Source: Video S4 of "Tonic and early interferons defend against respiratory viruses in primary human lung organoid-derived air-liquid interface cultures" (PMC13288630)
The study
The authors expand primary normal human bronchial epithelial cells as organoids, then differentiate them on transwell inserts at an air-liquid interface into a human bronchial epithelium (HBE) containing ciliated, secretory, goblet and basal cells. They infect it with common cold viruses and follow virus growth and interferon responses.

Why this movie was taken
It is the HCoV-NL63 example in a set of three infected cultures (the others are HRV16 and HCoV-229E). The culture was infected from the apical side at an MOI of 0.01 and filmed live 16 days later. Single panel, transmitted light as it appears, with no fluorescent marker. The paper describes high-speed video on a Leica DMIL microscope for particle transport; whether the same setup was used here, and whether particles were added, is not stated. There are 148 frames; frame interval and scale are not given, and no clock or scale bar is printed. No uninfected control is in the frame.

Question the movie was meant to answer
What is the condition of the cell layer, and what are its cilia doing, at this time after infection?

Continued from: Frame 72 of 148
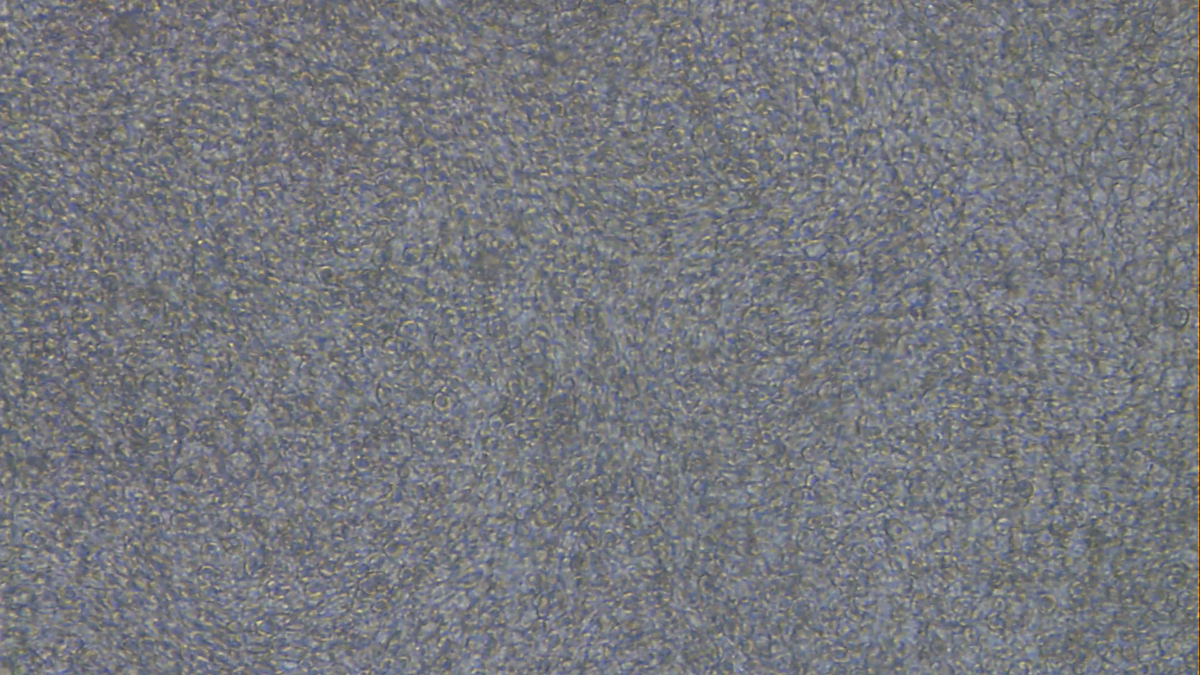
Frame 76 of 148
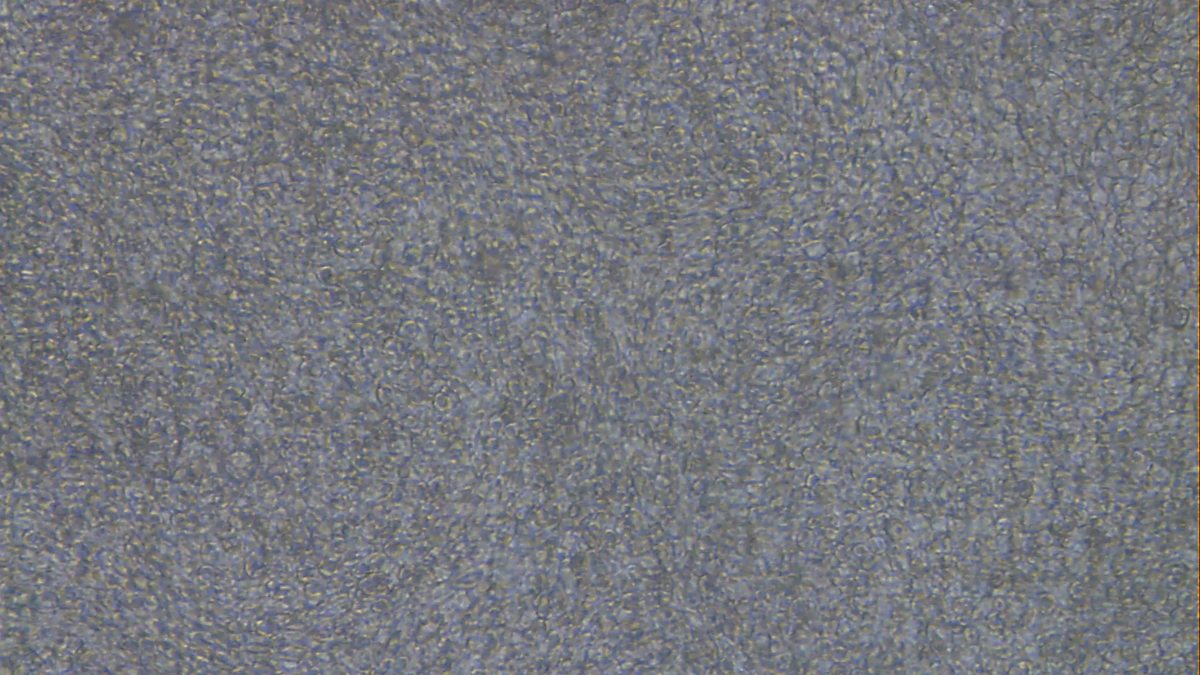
The cell layer keeps its arrangement over these four frames, and its cilia go on beating. The spot near the ring-like cell brightens at frames 72 and 75, again three frames apart. The pale round cell and the angular pale patch beside it keep their outlines and neighbours, as do the small cells around them, and no cell blebs, is extruded or leaves a gap. At this scale the layer remains continuous 16 days after NL63 was added, with still cell bodies under a moving apical surface.

Fine apical detail softens across all cells at once in the latest frame, again 15 frames after the last time, as the encoding explanation predicts, so it is not a change in stroke. The small bright spots on the surface stay in place, so no transport is seen. The stretch is too short to show any change in tempo, and nothing here says whether the beating cells were ever infected.

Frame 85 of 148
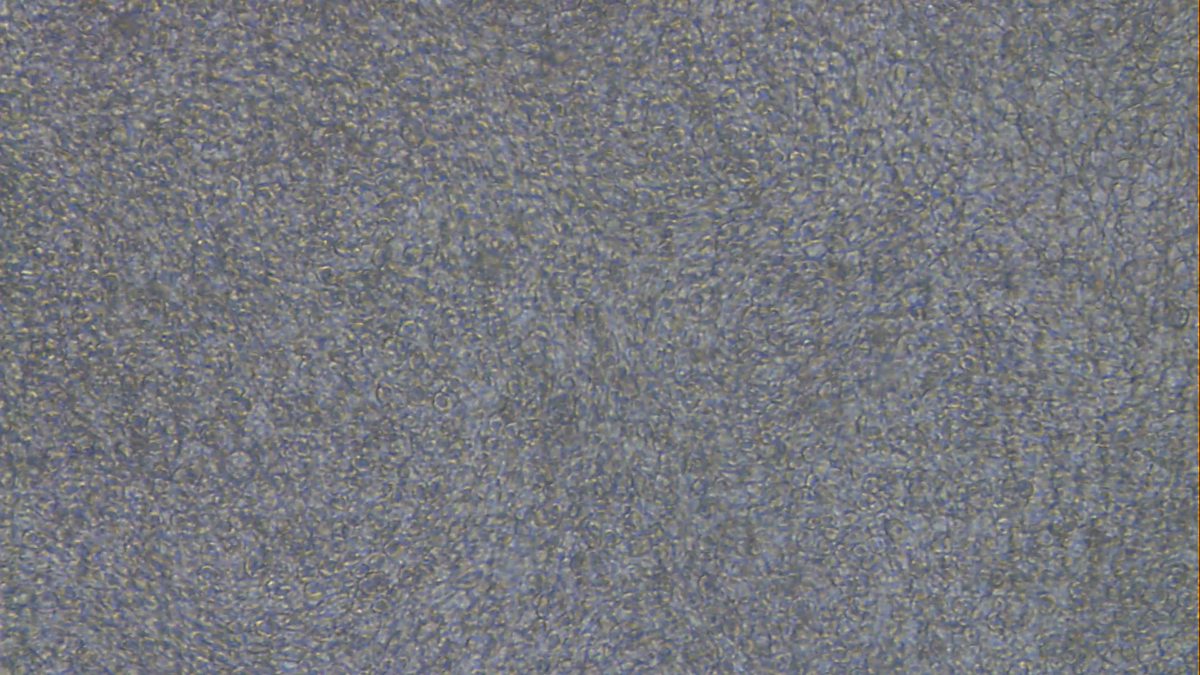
Cilia keep beating at the same places over these nine frames, with no sign of slowing. The spot near the ring-like cell brightens at frames 78, 81 and 85, and the slower one at 78 and 82. The contrast there reverses from frame to frame because it rises and falls with the stroke; reversal without drift is what a cyclic movement should give.

The ring-like cell and the small cells packed around it keep their outlines and contacts, and no cell blebs, is extruded or leaves a gap, so the sheet is still not visibly losing or rearranging cells.

The surface is not uniformly active, and the quieter areas could hold secretory or goblet cells, or ciliated cells whose cilia are lost, slow or out of focus. Any deficit from incomplete differentiation before infection would look the same as one caused by NL63.

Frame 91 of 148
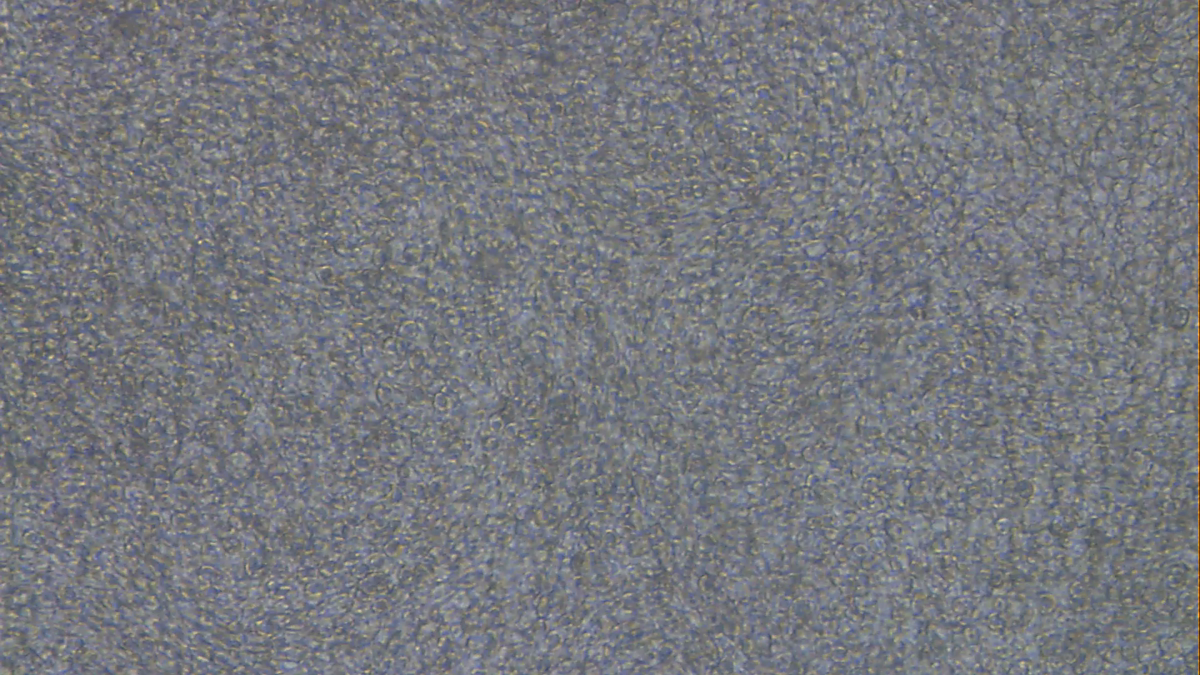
The epithelium did not visibly rearrange over these six frames while its cilia kept their rhythm. The spot near the ring-like cell brightens at frames 85, 88 and 91, and the slower one at 86 and 89. The pale round cell, the angular pale patch beside it and the small cells packed around them keep their outlines and neighbours, and no cell blebs, is extruded or leaves a gap, so the layer remains continuous with no visible cell loss.

Fine apical detail softens across all cells in the latest frame, again on the 15-frame encoding cycle, so it says nothing about the cilia. Separate places beating at somewhat different tempos fit many ciliated cells running their own dynein cycles. The frame rate could still disguise the true frequency, since a stroke faster than the camera can follow would appear slower, so the tempo in frames is an apparent one. Nothing is carried over the surface, and without an uninfected culture normal and reduced beating cannot be told apart.

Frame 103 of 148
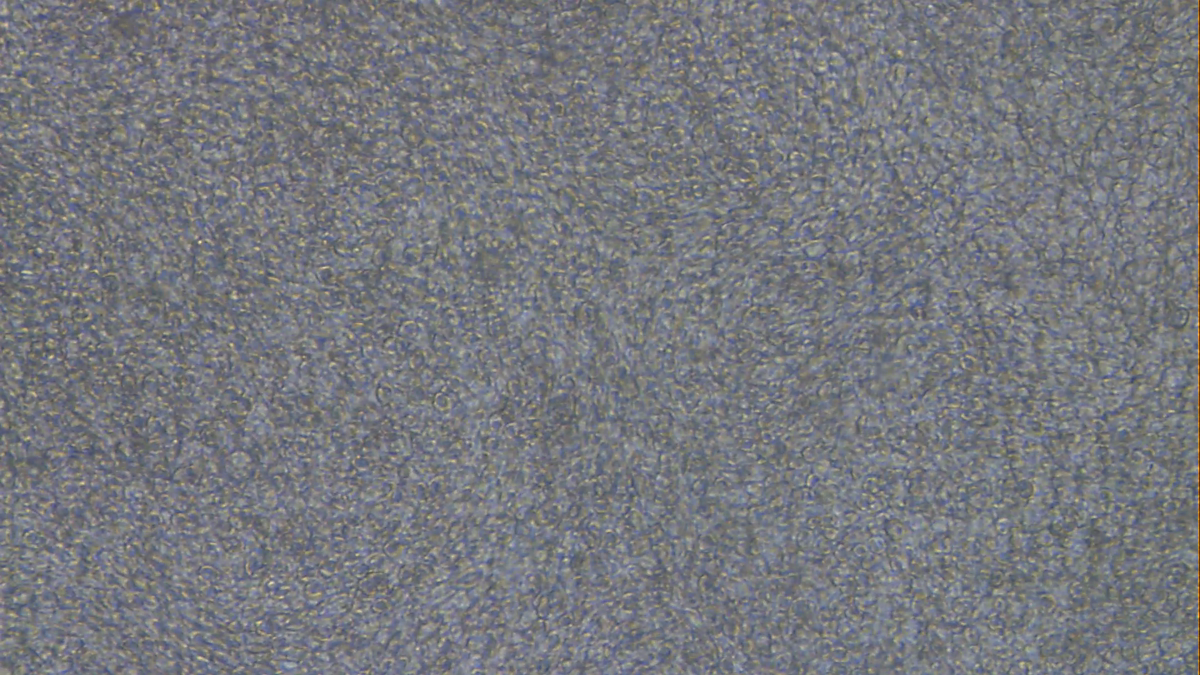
Ciliary beating stays steady through these 12 frames. The spot near the ring-like cell brightens at frames 91, 94, 97, 100 and 103, exactly three frames apart, and the slower one at 93, 97 and 100. So regular a local rhythm is hard to get from noise or from drifting fluid, and fits a tuft of cilia stroking in one place.

The ring-like cell, the pale round cells and the small cells packed around them keep their outlines and neighbours, and no cell blebs, is extruded or leaves a gap. A small dark patch near the ring-like cell looks slightly stronger in some frames, but it varies back and forth without growing or moving, so it gives no sign of a cell dying or being pushed out.

Nothing is carried over the surface. Clear fluid could be moving above the cells unseen, so the beating shows that cilia work in places, not that the layer clears mucus after NL63.

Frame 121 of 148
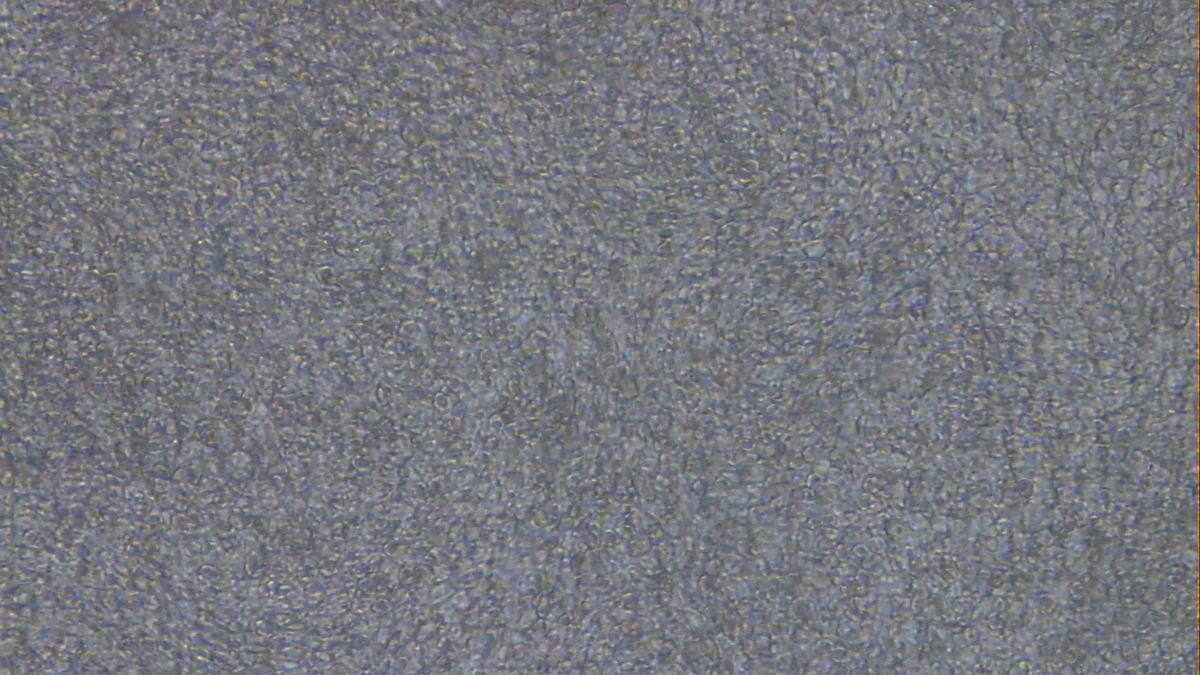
The cilia hold their tempo through these 18 frames, the longest stretch so far. The spot near the ring-like cell brightens every three frames from 103 to 121, and the slower one at frames 104, 107, 111, 114, 118 and 121. The two fall in and out of step with each other, so each place is keeping its own rhythm and the flicker is not one change imposed on the whole sheet.

The ring-like cell, the pale round cell, the angular pale patch and the small cells around them keep their outlines and neighbours, and no cell blebs, is extruded or leaves a gap. The small dark patch near the ring-like cell also stays put without growing, which fits a fixed feature of the layer better than a cell being pushed out.

Fine apical detail softens across all cells in the latest frame, on the same 15-frame encoding cycle, so it does not report a change in stroke. Nothing is carried over the surface, and no quiet area can be tied to NL63.

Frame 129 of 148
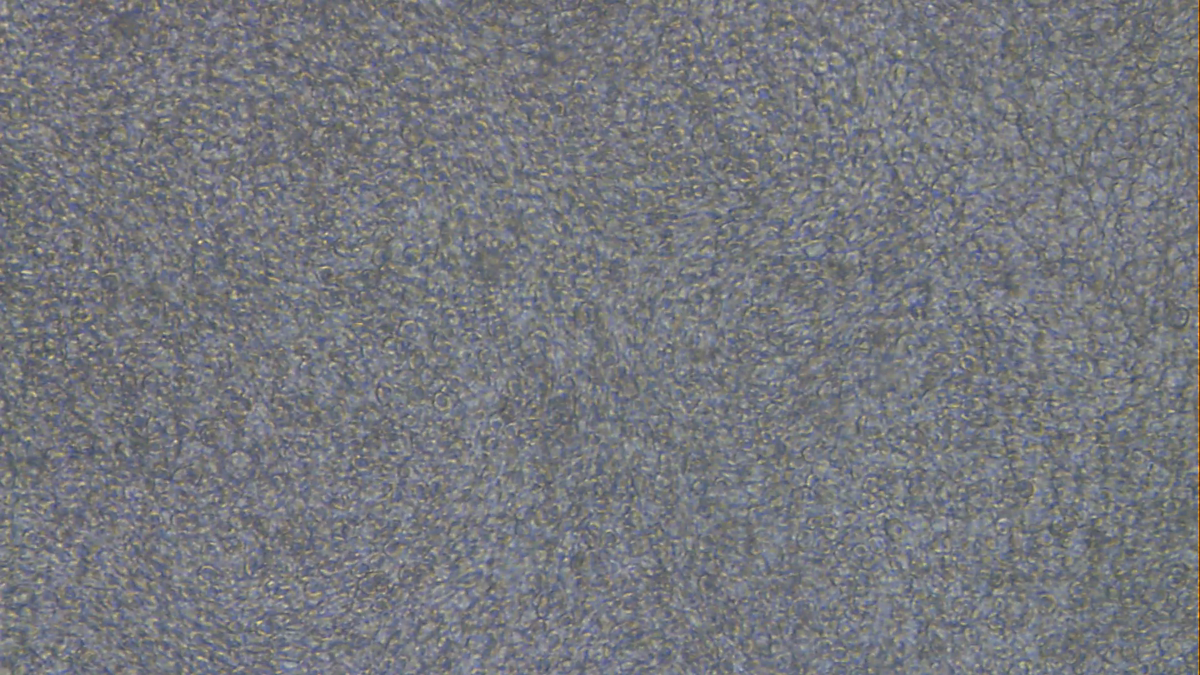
The epithelium keeps its arrangement and its beat over these eight frames. The spot near the ring-like cell brightens at frames 121, 124, 126 and 129, and the slower one at 121, 124 and 128, so strokes continue without a pause. The ring-like cell, the pale round cell, the angular pale patch beside it and the small cells around them keep their outlines and neighbours, and no cell blebs, is extruded or leaves a gap. The sheet therefore still shows no active cell loss or rearrangement, though slow turnover could be missed.

Fine apical detail sharpens gradually across all cells after frame 121; this is recovery from the encoding cycle, and the local strokes run through it. The small bright spots stay in place, with nothing carried over the surface. Working cilia in these places mean that at least some ciliated cells, the known target of NL63 (PMC7413383), are present and functional, but not whether they survived infection, escaped it or were newly made.

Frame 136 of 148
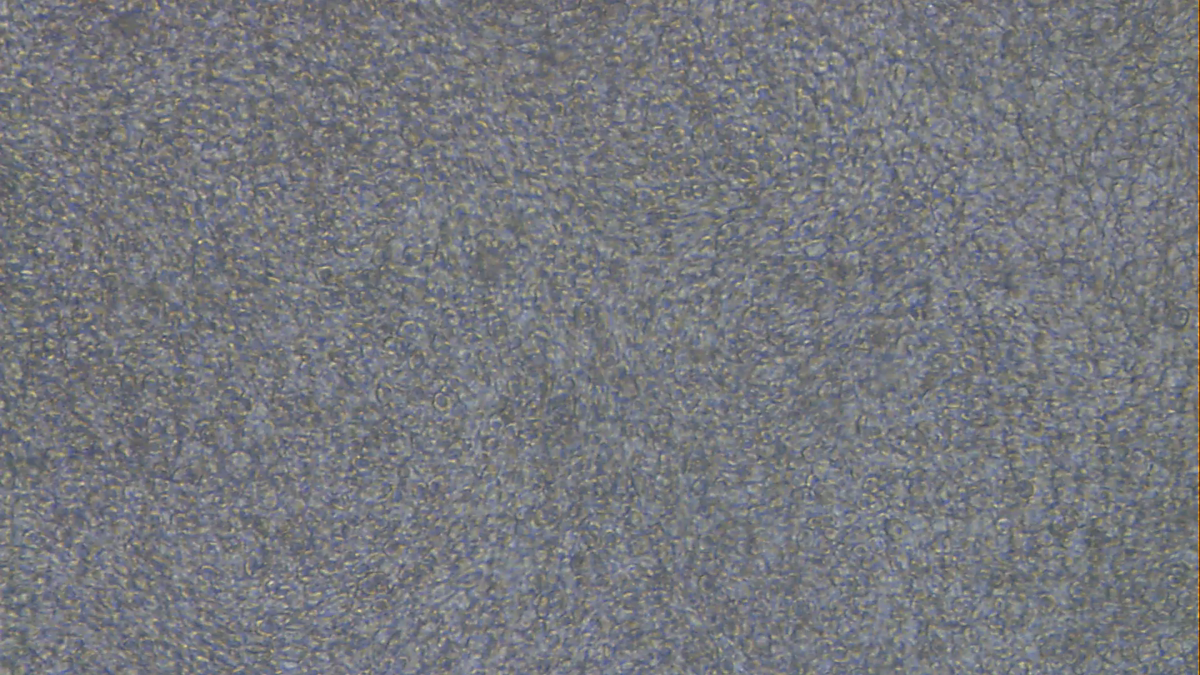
The cell layer did not visibly rearrange over these seven frames, and its cilia kept beating. The spot near the ring-like cell brightens at frames 132 and 135, and the slower one at 131 and 136. The ring-like cell, the pale round cell and the small cells packed around them keep their outlines and neighbours, and no cell blebs, is extruded or leaves a gap. The layer stays continuous, with no sign of active cell loss, although its barrier function and any slow turnover remain untested.

Fine apical detail softens across all cells in the latest frame, again on the 15-frame encoding cycle, so it does not report cilia slowing or stopping. Before that, the liveliest spots change almost five times as strongly as the quietest areas, the same contrast as earlier, so there is no sign that beating is fading during the film. Nothing is carried over the surface, and without an uninfected control the amount of beating cannot be judged normal or reduced.

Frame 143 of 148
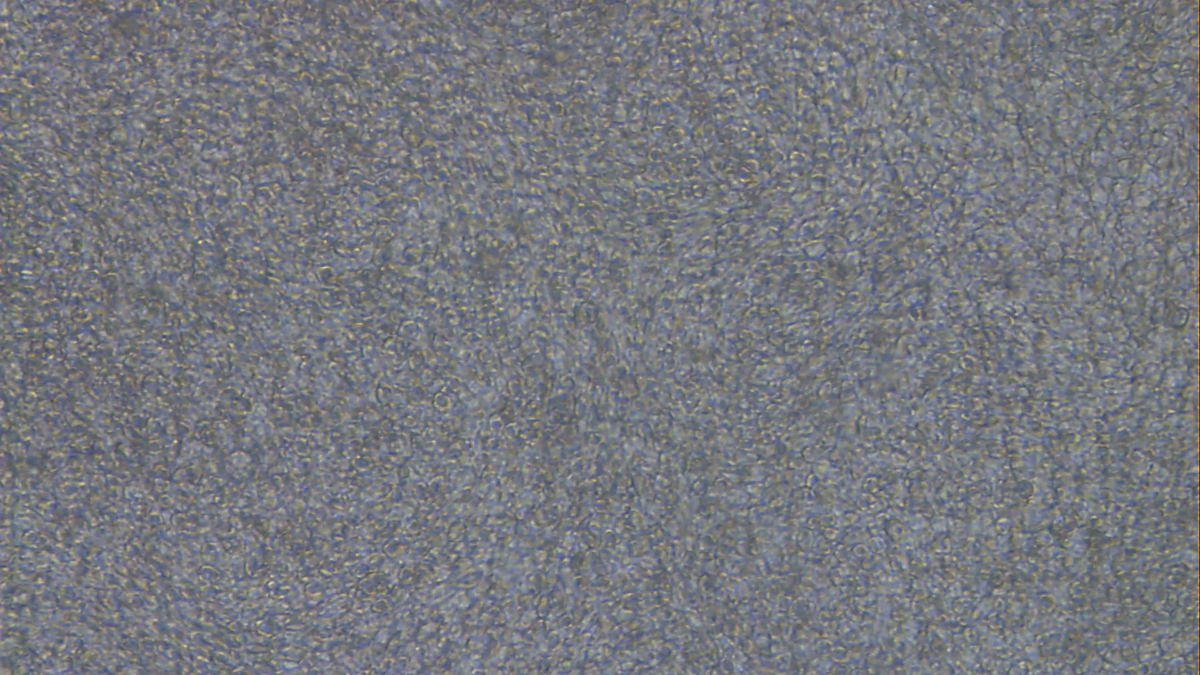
Ciliated cells are still beating near the end of the film, over a sheet that has not moved. The spot near the ring-like cell brightens at frames 138 and 141, three frames apart as in the first frames. The pale round cell, the angular pale patch beside it and the small cells around them keep their outlines and neighbours, and no cell blebs, is extruded or leaves a gap. The layer is therefore continuous 16 days after NL63, with no cell loss visible, which fits either limited killing or earlier damage since repaired by basal cells.

The pale round cell is itself uneven: one side hardly flickers, while its opposite rim is among the livelier places. A non-ciliated cell, perhaps a goblet cell, bordered by ciliated neighbours would look like this. Nothing is carried over the surface. Judging clearance would need tracer particles and an uninfected culture, and a cilia stain with a viral stain would be needed to link quiet areas to infected cells.

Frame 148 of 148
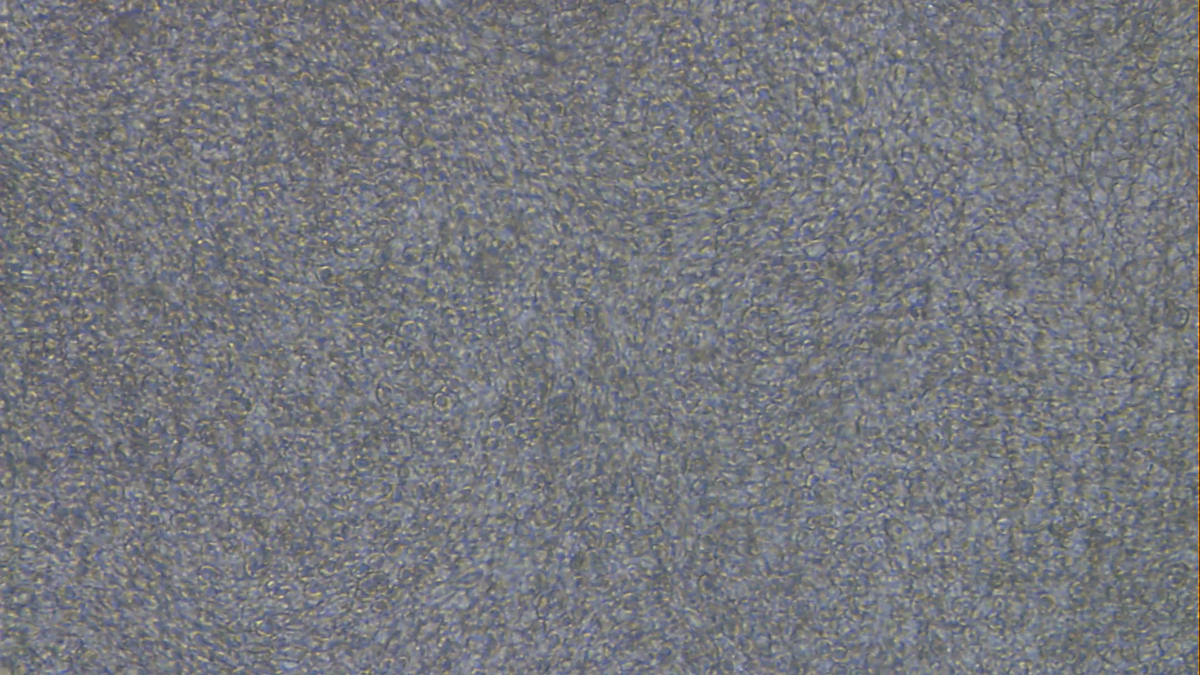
The epithelium did not visibly rearrange over these last five frames, and the cilia were still stroking: the spot near the ring-like cell brightens at frames 144 and 147. The ring-like cell and the small cells packed around it keep their outlines and neighbours, and no cell blebs, is extruded or leaves a gap, though slow shedding could continue unseen.

The film ends with both halves of its question partly answered. The bronchial cells still form a continuous sheet 16 days after NL63, so if the virus killed cells, surviving neighbours or basal-cell progeny have probably closed the gaps. Cilia have beaten throughout, at scattered places with steady local tempos of roughly one cycle every three to four frames, while larger angular cells toward one edge stayed quiet. NL63 has therefore not abolished ciliary beating in this field. Whether fewer cells beat than before, or whether they still move mucus, cannot be told without an uninfected culture and particles to follow.

